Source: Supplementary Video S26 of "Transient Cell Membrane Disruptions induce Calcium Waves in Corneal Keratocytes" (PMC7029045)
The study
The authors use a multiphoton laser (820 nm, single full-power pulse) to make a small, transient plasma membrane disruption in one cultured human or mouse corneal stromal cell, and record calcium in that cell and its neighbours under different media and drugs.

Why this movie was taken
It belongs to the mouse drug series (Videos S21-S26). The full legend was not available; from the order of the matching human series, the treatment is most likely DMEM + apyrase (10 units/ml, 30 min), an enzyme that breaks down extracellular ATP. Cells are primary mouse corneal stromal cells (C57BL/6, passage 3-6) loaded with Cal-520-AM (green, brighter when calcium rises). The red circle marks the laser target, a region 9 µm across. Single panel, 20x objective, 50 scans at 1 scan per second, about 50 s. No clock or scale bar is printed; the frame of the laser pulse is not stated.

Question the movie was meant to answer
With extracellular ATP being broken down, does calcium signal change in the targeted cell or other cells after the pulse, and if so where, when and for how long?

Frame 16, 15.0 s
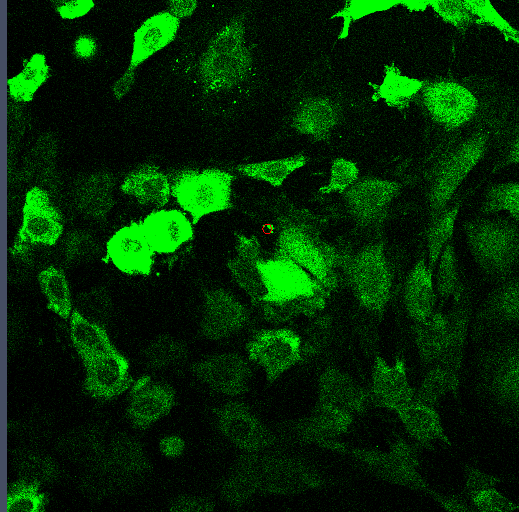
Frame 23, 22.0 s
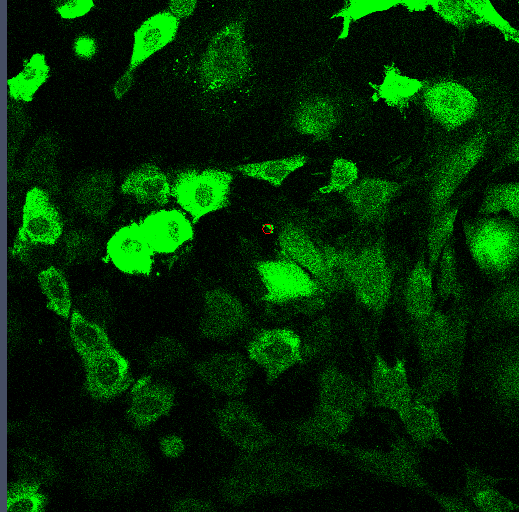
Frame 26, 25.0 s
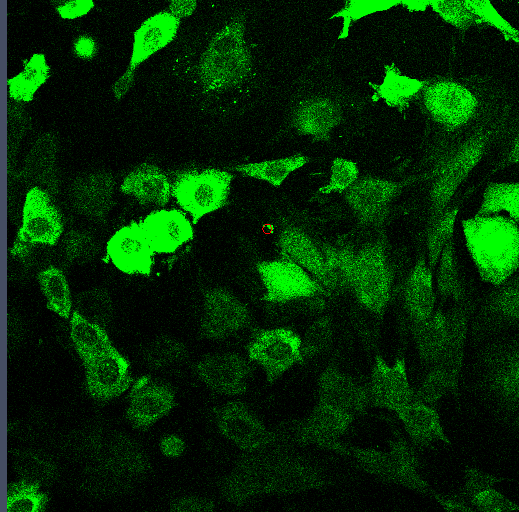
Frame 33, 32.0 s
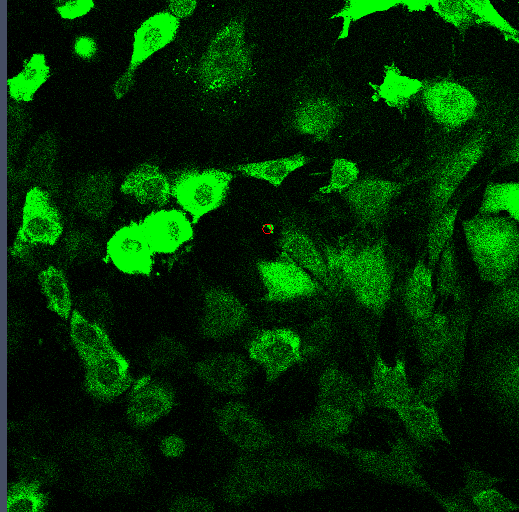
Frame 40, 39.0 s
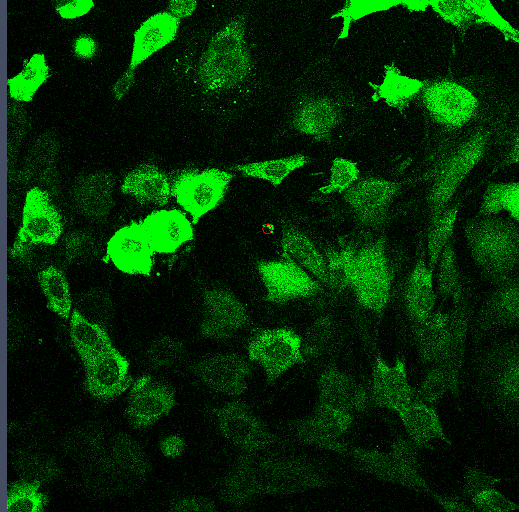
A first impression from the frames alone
The spread cell shows a slow, graded rise that enters at the contact and holds a plateau instead of firing. Seen: the pair-facing end begins to rise at about 9-14 s and reaches about twice its early signal. The body follows over the next 15 s or so, and the rise weakens with distance, levels off at about 36-39 s and is mostly kept to 49 s. Inference: this is unlike the fast rise and fall of the distant cell in the same field, so two modes of response may coexist: junctional supply that remains graded, and regenerative store release. A front taking 15 s or more to cross one cell is slow for a regenerative calcium wave and suggests buffered calcium diffusion, slow IP3 entry or limited release. Passage of Cal-520 dye itself from the pair through junctions is a further alternative that the notes did not consider, although its size and charge may limit it.

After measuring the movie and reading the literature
Calcium signal creeps slowly through a wounded cell's neighbour
After a laser wound, one nearby cell filled slowly with calcium signal from the end facing the wounded cells, weaker with distance, while a distant cell in the same field fired all at once and faded; whether the signal came through cell-cell channels was not tested in this cell.

The deciding test is missing. No gap-junction block, calcium-free or store-depletion test was applied to this cell, and the one comparison available does not discriminate.

A laser wound between frames 1 and 2 loads two adjoining mouse corneal stromal cells with calcium signal, in apyrase (legend). The observation about the spread cell beside them is confirmed. After removing a 20% field drift, the contact end passes +15% at about 10 s and mid-body at about 23 s. Half-times run from 20 s to about 28 s, and the plateau falls from dF/F0 1.66 to 0.12 across the cell. It levels off at 36-42 s and declines slowly near the contact. Beyond about 30 px the half-times overlap, so the moving front is shown for the first half only. A distant cell in the same field rises in about 2 s at all positions and fades.

Diffusion with D 12-25 um2/s fits broadly, but underestimates the region near 14 um and overpredicts the far end. Dye transfer is unlikely, since resting brightness was similar in pair and neighbour. IP3 with weak local release, or a very local extracellular signal, remains possible.

I applied one rule to all six movies opened. Slow, sustained regions number 5 of 23: S26 1/2, S24 3/5, S20 1/2, and none in S25 with 18alpha-GA (0/4), S21 in DMEM (0/6) or S22 in BCTC (0/4). Four of the five also weaken with distance. The absence with 18alpha-GA fits a junctional route, but the untreated control lacks slow regions too, so it is no evidence of cause. Rise times form a continuum of 2-18 s, so two separate modes are not established beyond the two contrasting cells in S26.

In the source paper, Fig 8a shows this movie as stills and Fig 8b,c as counts and areas. Fig 1b already plots slow, sustained human neighbours; Fig 6b shows Cx43 at mouse contacts; Figs 3, 7 and 9 show other treatments. I found no within-cell measurement; whole cells were traced.

The kind of signal is known. The nearest paper, PMC7771078, reports slow, sustained spread at 4-9 um/s around an ablated cardiomyocyte, attributed to junctional diffusion, and fast transients in fibroblasts. What is left is a slow within-cell gradient in a corneal stromal cell in apyrase. Seen: slow, graded entry from the contact. Untested: the channel and the carrier.

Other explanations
1. IP3 through junctions with weak, local store release (about 0.22). For: same entry point and order; model misfits leave room for an active process. Against: IP3 is expected to spread faster and often triggers all-or-none release (background knowledge). In calcium-free medium, thapsigargin lowers mouse responder number further (Fig 3b), so stores matter to the population response; this does not identify the source in this cell.

2. Local extracellular signal at the nearest edge (ATP escaping apyrase, or another factor) (about 0.18). For: nearest end first; in the 18alpha-GA movie one neighbour also responds in order of distance (r 0.41), so order alone does not prove junctions. Against: other nearby cells show only drift; slow spread within the cell would need a local, non-regenerative response.

3. Cal-520 passing through junctions (about 0.04). Against: pair and spread-cell body had similar resting brightness (about 75), so little dye gradient; the body reaches about 130, above the wounded cell's final 73. Cell thickness makes this an estimate.

4. Artefact: drift, focus, clipping, overlap (about 0.06). Against: drift-corrected, registered, little clipping; the pair's lamellae dim while the cell brightens. Pixels at the contact may mix cells; focus change within one cell cannot be fully excluded.

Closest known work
Nearest: PMC7771078 (opened). Laser ablation of one cardiac cell gives slow, sustained, distance-dependent calcium spread at 4-9 um/s in cardiomyocytes, argued to be diffusion through Cx43 junctions, and fast, transient signals in fibroblasts. Same: kind of signal, speed, proposed cause. Left as new: the slow within-cell gradient in a corneal stromal (fibroblast-type) cell after a membrane wound, in apyrase.

PMC5640625 (opened). Astrocytes: persistent proximal rises need gap junctions and resist apyrase; transient distal rises need ATP. Differs: its proximal spread is rapid; here the near cell is slow and the distant transient occurs in apyrase.

PMC11023258 (opened). Same wounding in corneal epithelium; propagation in culture not reduced by gap-junction inhibitor or apyrase. No within-cell analysis in the passages read.

PMC3629559 (abstract only). Wound calcium flash through gap junctions in Drosophila epidermis.

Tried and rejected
- 18alpha-GA as proof of a junctional route: rejected after counting; controls S21 and S22 have no slow regions either.
- Two distinct modes across movies: not supported; rise times form a continuum, 52% of S21 responding pixels fall in neither class.
- Field drift: about 20%, too small and not ordered. Motion: at most 0.05 px. Clipping: at most 6% of pixels. Dye transfer: little resting dye gradient.
- Hand-drawn profiles in S24 missed cell axes; replaced by pixel regressions (two seeds gave no region) and the automatic count.
- S24 lower-left cell: ordered in time (r 0.91), but amplitude rises with distance (r +0.55) and 27% of pixels are near clipping, so not an exact copy.
- S24 bottom cell is 112 px from the target; its contact with a loaded cell was not established.

